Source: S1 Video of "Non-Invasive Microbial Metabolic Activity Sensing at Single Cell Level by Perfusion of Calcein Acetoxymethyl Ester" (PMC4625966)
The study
The authors grow wild-type Corynebacterium glutamicum ATCC 13032 in microfluidic chambers 1 µm high, so that colonies stay one cell thick. They perfuse medium containing calcein acetoxymethyl ester (CAM, normally about 46 µM), which esterases inside cells convert to violet-fluorescent calcein. They test this signal as a readout of metabolic activity under different conditions.

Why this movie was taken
It is the reference, without starvation or antibiotics. Left panel: minimal medium CGXII + 4% glucose, pH 7.0. Right panel: complex medium BHI (brain heart infusion), pH 7.0. Grey is phase contrast; the blue overlay is calcein fluorescence, which depends on CAM conversion and on calcein leaving the cell. Cultures are kept at 30 °C; the usual imaging interval is 8 min. Each panel has its own clock, in hours, and the two do not match: the last frame reads 9.7 h left and 4.9 h right. Scale bars 10 µm.

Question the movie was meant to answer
How do colony growth and calcein fluorescence of individual cells behave over time in each of the two media?

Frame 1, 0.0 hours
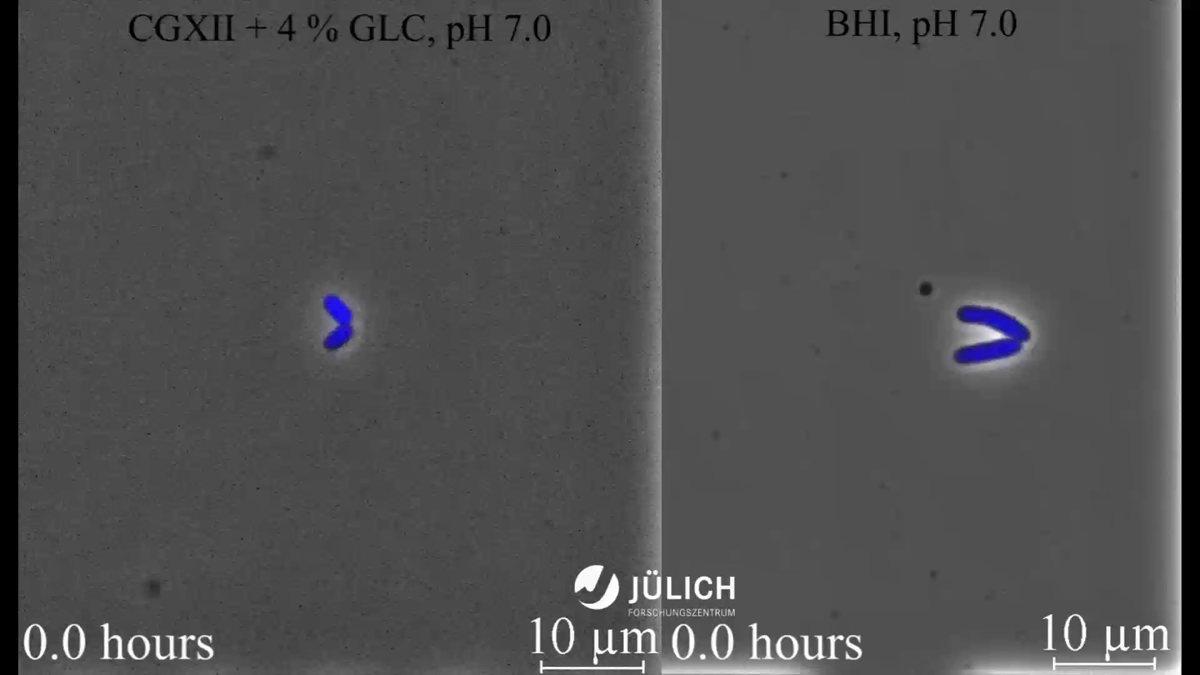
Each chamber holds a founding pair of *Corynebacterium glutamicum*, probably two sisters from an earlier division. Both pairs form a V joined at one pole. In this species, that is the signature of snapping division: known work shows that the rods elongate by inserting wall at their poles, build a septum, then hinge apart within about 10 ms when the outer wall tears on one side first (PMC4999543).

Uncharged CAM can enter through the mycolic-acid envelope and membrane, and intracellular esterases cleave it to charged, fluorescent calcein, which crosses membranes poorly unless it is exported. Brightness therefore reports a balance of CAM uptake and hydrolysis against calcein export or leakage and dilution by growth, not enzyme activity alone. The experiment asks how that balance holds as cells multiply on glucose minimal medium or on BHI, which supplies ready-made amino acids and other building blocks.

All four cells are already calcein-positive, so they have working esterase and envelopes intact enough to retain product. The glucose-grown cells are short, roughly 3 µm, and the upper sister is about 40% brighter than the lower; the BHI cells are equally bright and about 7 µm long, consistent with richer nutrition and faster growth, though one frame cannot show rate. The BHI pair looks dimmer, perhaps through dilution or export, but display scaling may differ between the panels.

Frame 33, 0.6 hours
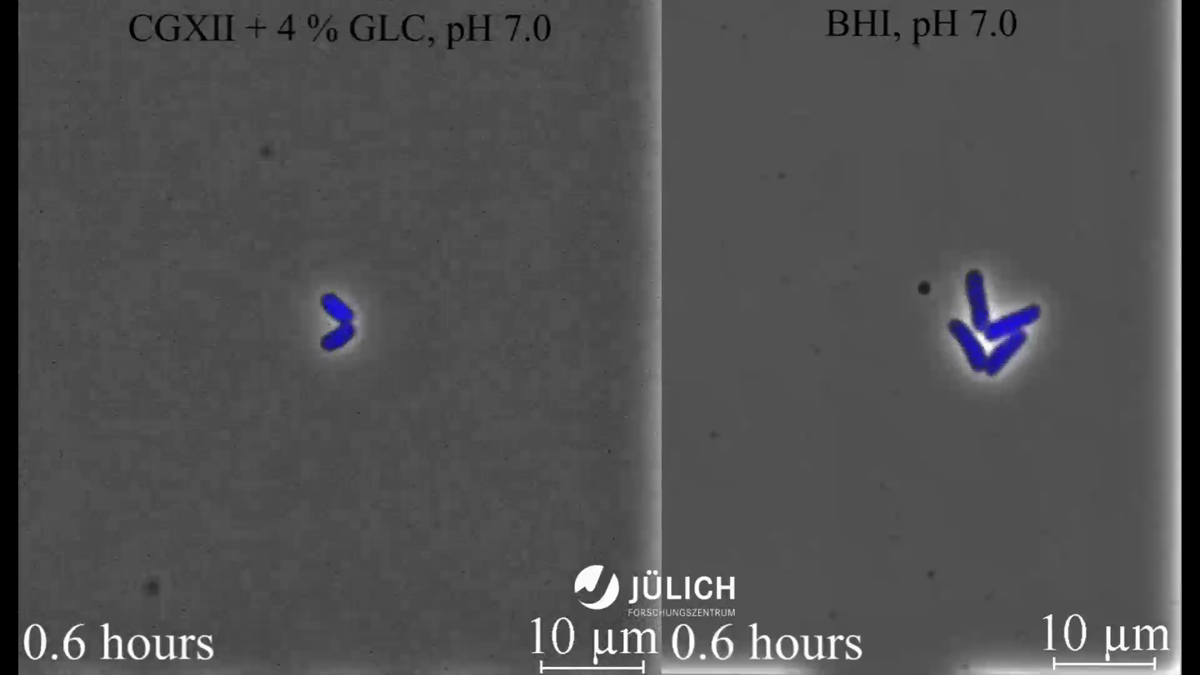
Both BHI founders complete a division by snapping, first the lower cell by 0.2 h and then its sister by 0.3 h, so the pair becomes four cells. Each rod goes from nearly straight to a sharp V between consecutive images, as expected if turgor and wall tension build until the outer wall over a finished septum tears on one side and the other side holds as a hinge. The daughters then lengthen visibly. The founders were therefore long largely because they were about to divide, and their V was left from a division a cycle earlier.

Separation causes no sudden loss of calcein. The BHI cells dim by only about 10% while their combined area grows by about 40%, so continued CAM hydrolysis must replace much of what growth dilutes; division itself merely partitions cytoplasm.

The glucose pair lengthens by about a tenth and does not divide, yet its calcein already falls by nearly a fifth, at least as fast as in BHI. Dilution could account for most of that. The upper sister stays clearly brighter. These short cells may simply be earlier in their cycle, so growth rates cannot yet be compared.

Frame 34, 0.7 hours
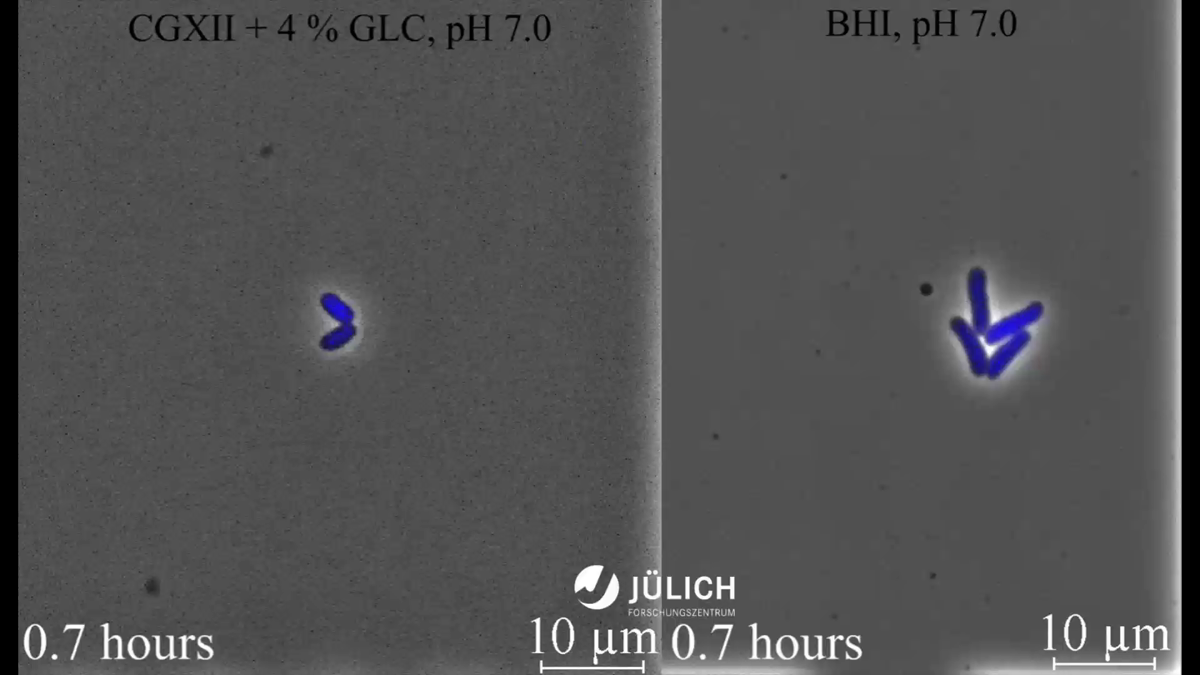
The four BHI daughters go on elongating between divisions. Each rod gains perhaps a few percent in length over this single imaging step, near the limit of what can be measured, and none snaps. The growth fits known polar wall insertion in this species, where the scaffold protein DivIVA recruits wall synthesis to the poles (PMC4285798), though this movie does not show where material is added. The sisters stay close to their shared poles, so remnants of the outer wall probably still tether them.

Calcein slips by about a tenth in the BHI cells, with the right-hand upper daughter the brightest, so CAM conversion is starting to fall behind dilution and loss. The darker outer tips are probably an overlay offset or display cutoff, since freely diffusing calcein should even out along a cell this small almost at once.

The glucose pair hardly changes in size and does not divide, but it loses about a fifth of its calcein in this one step, most clearly in the lower sister. Growth cannot dilute it that fast, so export, leakage or a drop in CAM supply probably contributes, although video compression may sharpen a single step.

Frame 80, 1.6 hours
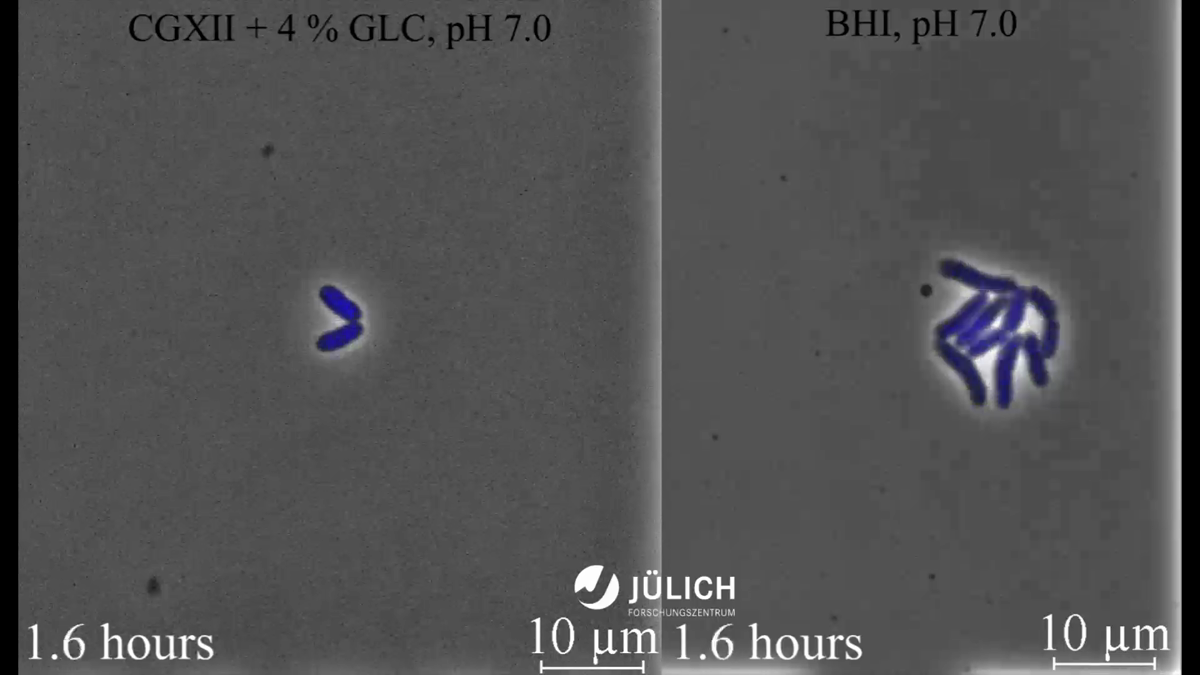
The BHI colony completes a second round of snapping division and starts a third. The two upper cells hinge by 0.8 h and the two lower ones by 1.0 h, making eight. All eight then lengthen, until at 1.6 h the central rod appears to have split and the right-hand outer rod is sharply bent, probably snapping too. With the first round at 0.2-0.3 h, this gives a cycle of roughly 40 minutes. Growth and hinging pack the sisters into folded, side-by-side groups.

Calcein halves across the BHI cells, including the formerly brightest one, while their combined area nearly doubles. That is about the loss growth alone would cause if little new calcein were retained; export or less CAM reaching the cells is also possible. Dimming alongside vigorous division argues against metabolic decline.

The glucose cells have now clearly lengthened, from about 3.2 µm at the start to 4.6 µm, without dividing, so they are growing slowly rather than paused. Their calcein falls a little further by 0.8 h and then nearly levels off at just over half its starting value. The earlier part of that fall was faster than such slow growth could dilute, so slow growth does not by itself preserve calcein; from 0.8 h CAM conversion roughly balances loss.

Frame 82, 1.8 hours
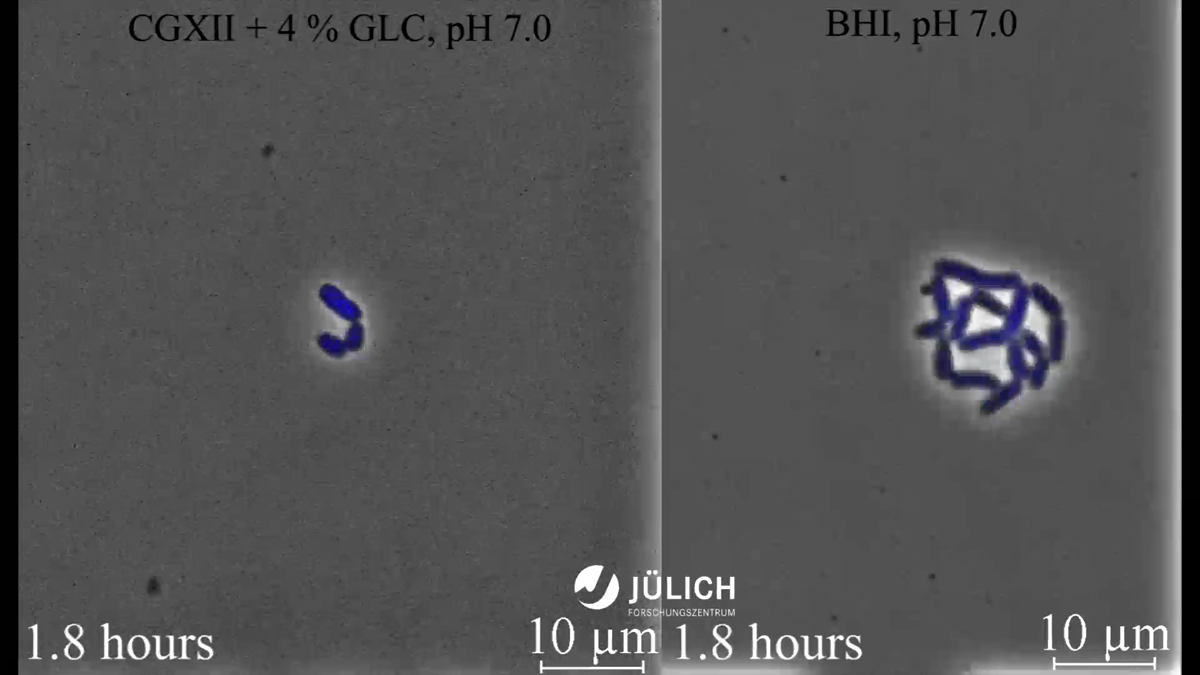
The BHI colony carries out most of its third division round in one burst. At least four rods, including the lower-left, lower-central and right-hand ones, now hinge sharply near mid-length, while the long upper rod still shows no clear snap. Such near-synchrony fits close relatives on similar cycle timing. The snapping daughters swing outward and probably push their neighbours, opening the side-by-side bundle into a mesh of rods that still touch at their ends. Rounds at about 0.2-0.3, 0.8-1.0 and 1.6-1.8 h stretch my cycle estimate to 40-50 minutes.

The glucose-grown lower sister makes its first division, snapping into two short daughters, while the brighter upper sister remains whole. So slow growth does lead to division, but sisters can differ in timing.

All the clearly resolved glucose cells remain bright, whereas most BHI cells are dimmer, still consistent with faster dilution or export. Unevenly dim BHI segments may be overlay misalignment as cells move, so they are weak evidence of metabolic differences.

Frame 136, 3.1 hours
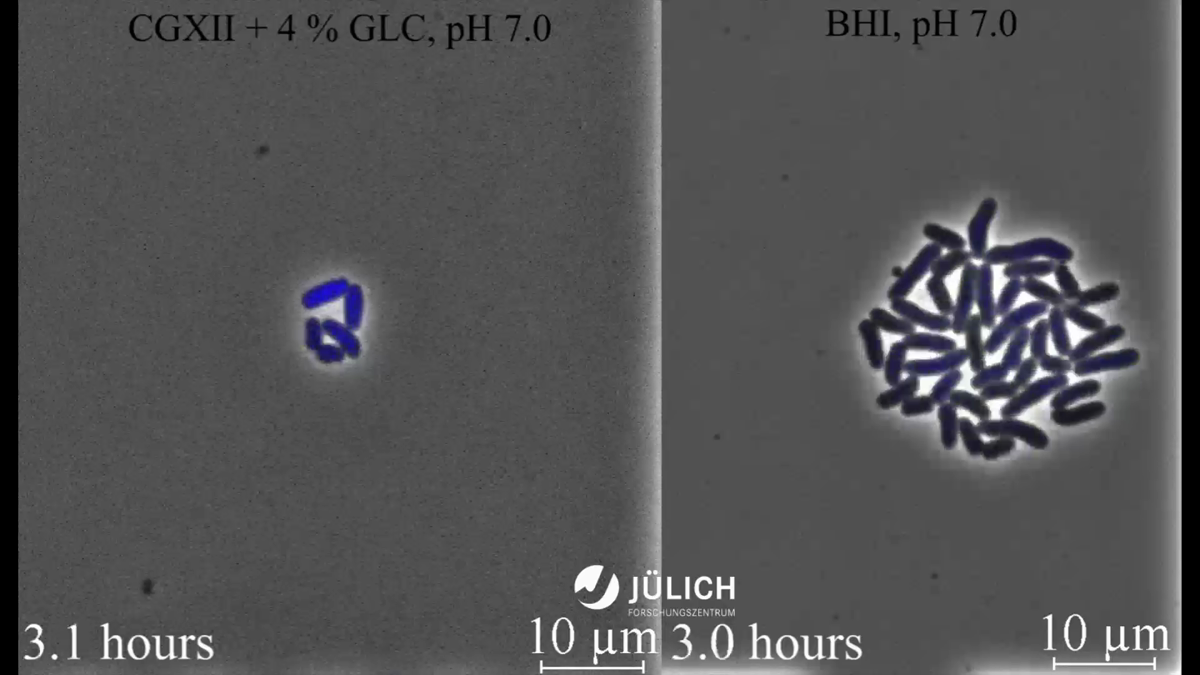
The BHI colony grows from about 16 cells to more than 40. A fourth round of snapping occurs mostly between 2.2 and 2.6 h, and a fifth is under way by 3.0 h. Marginal and inner cells now differ in timing, so synchrony is fading as small differences in cycle length add up. Snapping daughters push one another into a rounded, one-cell-thick sheet.

BHI calcein falls by more than half again, now unevenly. Whole rods at the rim, including the left-hand pair from 2.2 h, are nearly dark, while inner cells stay brighter; this makes real cell-to-cell differences likelier than I allowed. Rim cells should meet fresh CAM first, so shortage fits poorly. Faster calcein loss or washout there is possible, though neighbours' light may flatter the centre. Dark cells still divide, so dimness does not mean inactivity.

The brighter glucose sister divides by 2.3 h, and one lower daughter snaps by 3.1 h, a cycle of roughly 1.3 h. Calcein on glucose does not simply hold: it dips around 2.3-2.5 h, then rises by about a third by 2.9 h as the cells elongate, most strongly in the upper-left daughter. CAM conversion can therefore outpace dilution in growing cells.

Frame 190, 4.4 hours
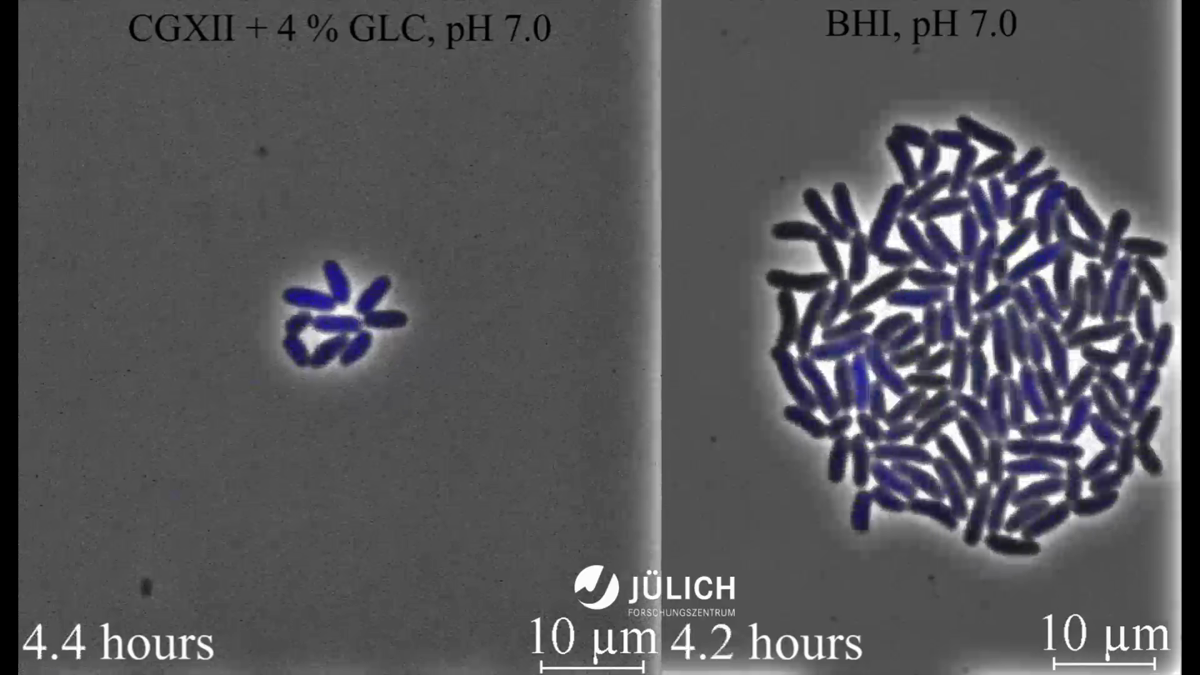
The BHI colony keeps growing exponentially, from about 45 cells to roughly 140 in 1.2 h, still about 45 minutes per doubling. Snapping is now scattered through the sheet, at the rim and inside. Inner cells must push many neighbours aside as they lengthen, yet growth shows no obvious slowing as the colony nears the chamber's side wall.

BHI calcein reaches its lowest level at 3.6-3.8 h, then the colony average jumps by half in one imaging step at 4.0 h, mainly inside, while many rim cells remain dark. So abrupt and shared a rise fits a change in focus or CAM delivery in this chamber better than simultaneous regulation in over a hundred cells. One lower-left cell brightens far more than the rest and stays bright, which neither stray light nor a shared change explains. It probably retains more calcein, through weaker export, slower growth or greater CAM uptake.

The glucose colony goes from five cells to nine: a lower daughter snaps by 3.5 h, both upper cells by 3.7 h, about 1.4 h after their birth, and a lower-left one by 4.4 h. Its calcein falls by about a third between 3.3 and 3.8 h, roughly twice what growth alone would dilute, and one right-hand daughter becomes nearly dark. Export, or a change in CAM supply, probably contributes.

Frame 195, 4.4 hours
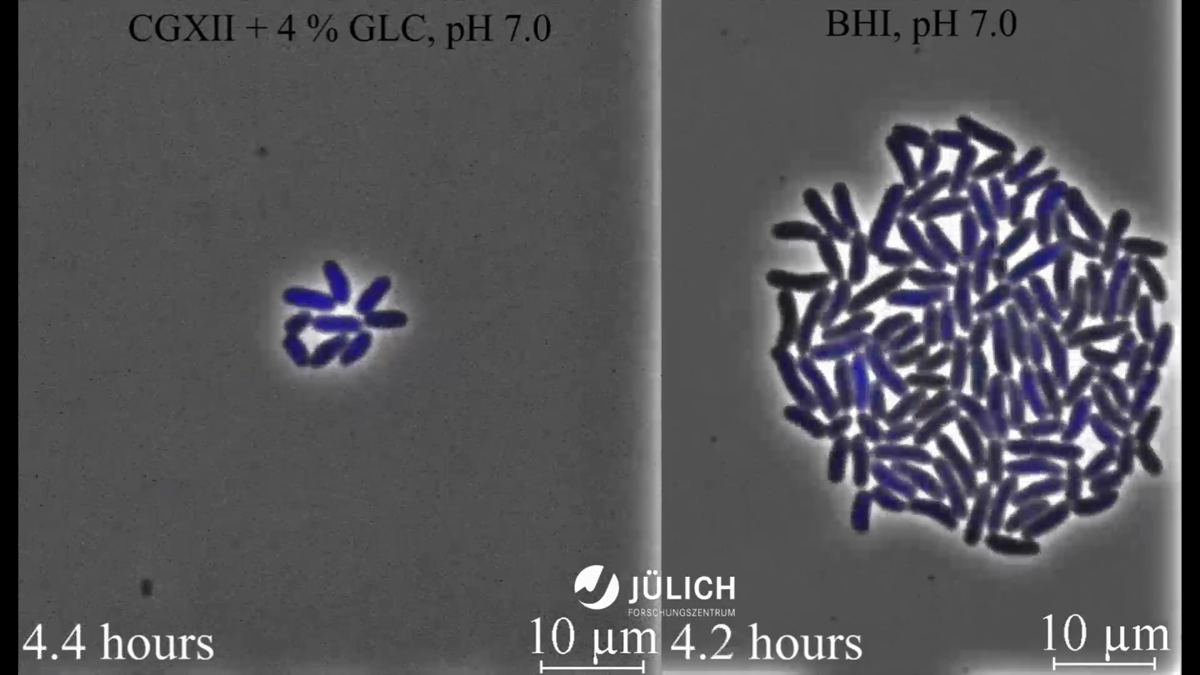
Neither colony changes here: both clocks stand still (4.4 h on glucose, 4.2 h on BHI), every cell keeps its place and calcein level, and no rod lengthens or snaps. This is the same imaging time point held on screen, so it says nothing about a pause in growth or metabolism.

The held BHI image does refine my rim-versus-interior contrast. Several nearly dark cells lie well inside the sheet, some within a cell length or two of the brightest lower-left cell. Neighbours this close should meet almost the same CAM concentration, so supply alone probably cannot set their brightness. Differences in calcein export, CAM uptake or esterase content between individual cells are likelier, perhaps partly inherited, although one time point cannot separate them.

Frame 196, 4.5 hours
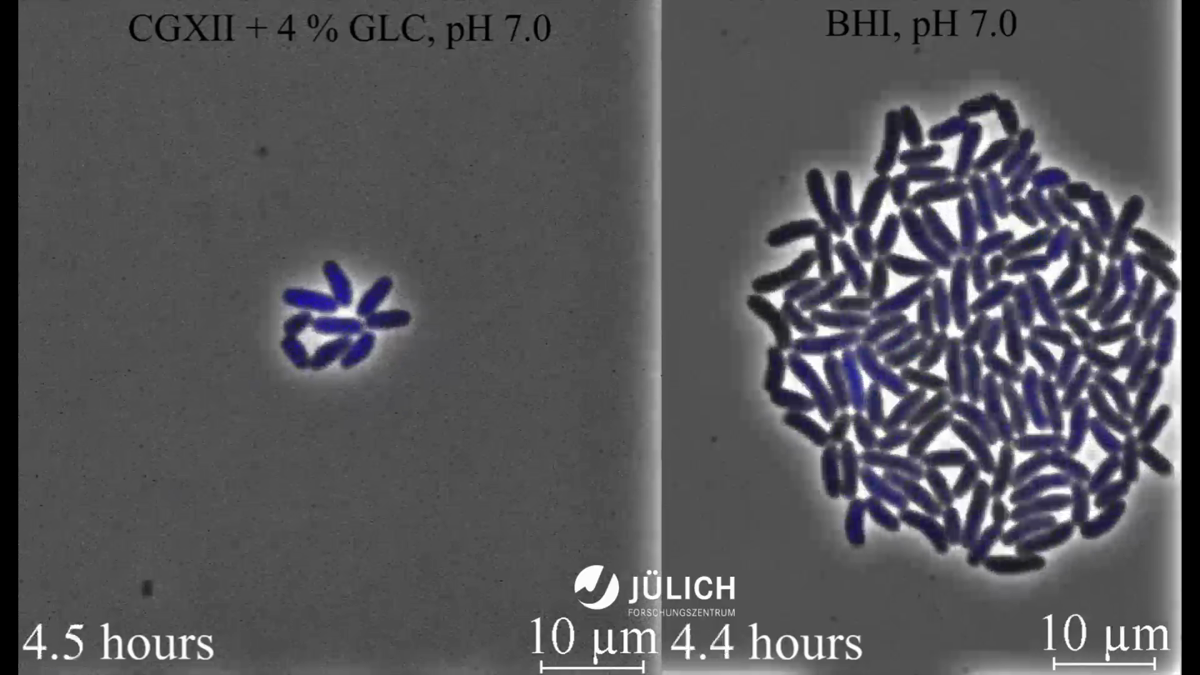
The BHI colony keeps growing by snapping division, and its rim moves outward by roughly a cell width or more on the free sides in one imaging step. Its area increases by perhaps 15%, about what a 45-minute doubling predicts, so crowding has not visibly slowed it. Snaps occur at the edge and inside: a long rod at the upper rim folds into an arch, and several lower-right interior rods become bent or hinged. The side facing the chamber wall advances less, probably because cells there begin to meet resistance and growth is redirected toward open space.

The brightest lower-left BHI cell keeps its lead but dims somewhat, and a bright upper-right rod appears to have split, leaving dimmer cells there. Dilution by growth alone would remove only about a tenth of their calcein in this time, so export may contribute, although cells moving between exposures blur the overlay.

The glucose group lengthens slightly at most, without a clear new division, and keeps its mixed brightness.

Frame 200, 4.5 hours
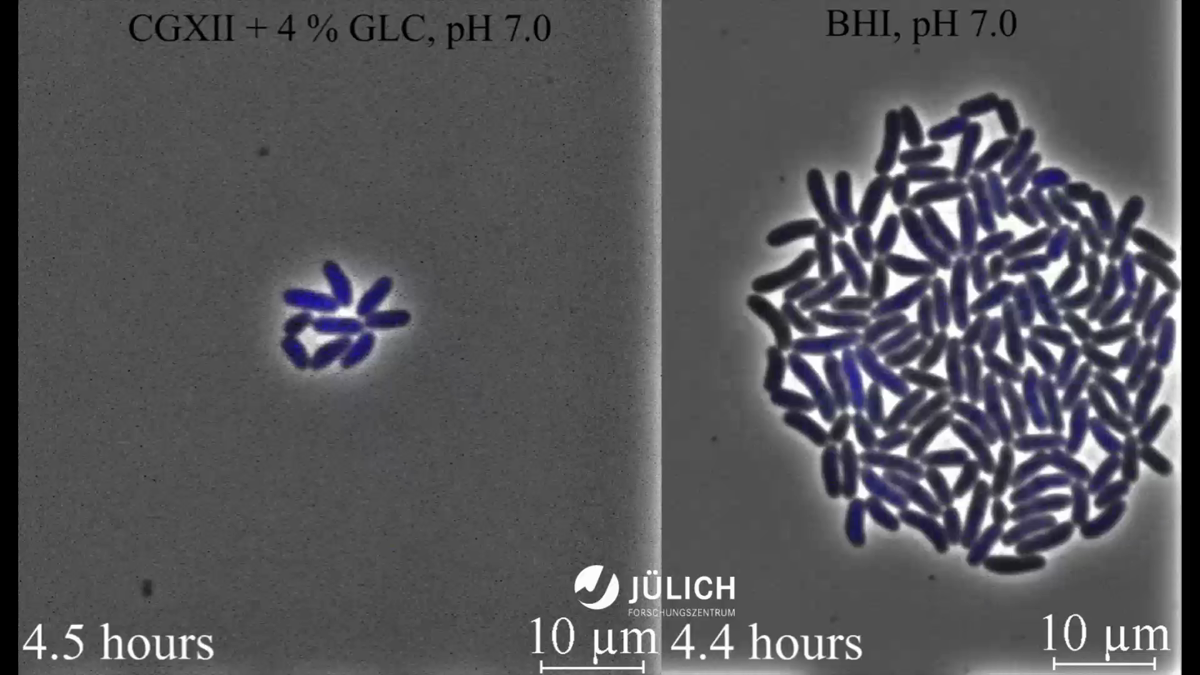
Neither colony grows, divides or measurably changes its calcein here. Both clocks stand still (4.5 h on glucose, 4.4 h on BHI) and every rod keeps its place and length, so this is one imaging time point held on screen, not a pause in physiology.

The held image shows that the BHI rim is not uniformly dark: a short rod at the upper right edge is among the brighter cells, while its immediate neighbours along the edge are nearly dark. These cells should meet much the same medium, so this supports individual differences in CAM uptake, hydrolysis or calcein export over position alone, though their ancestry cannot be read from one time point.

One correction: the brightest lower-left BHI cell shifts slightly in apparent brightness even within this hold, so the modest dimming I described in it is weak evidence for export.

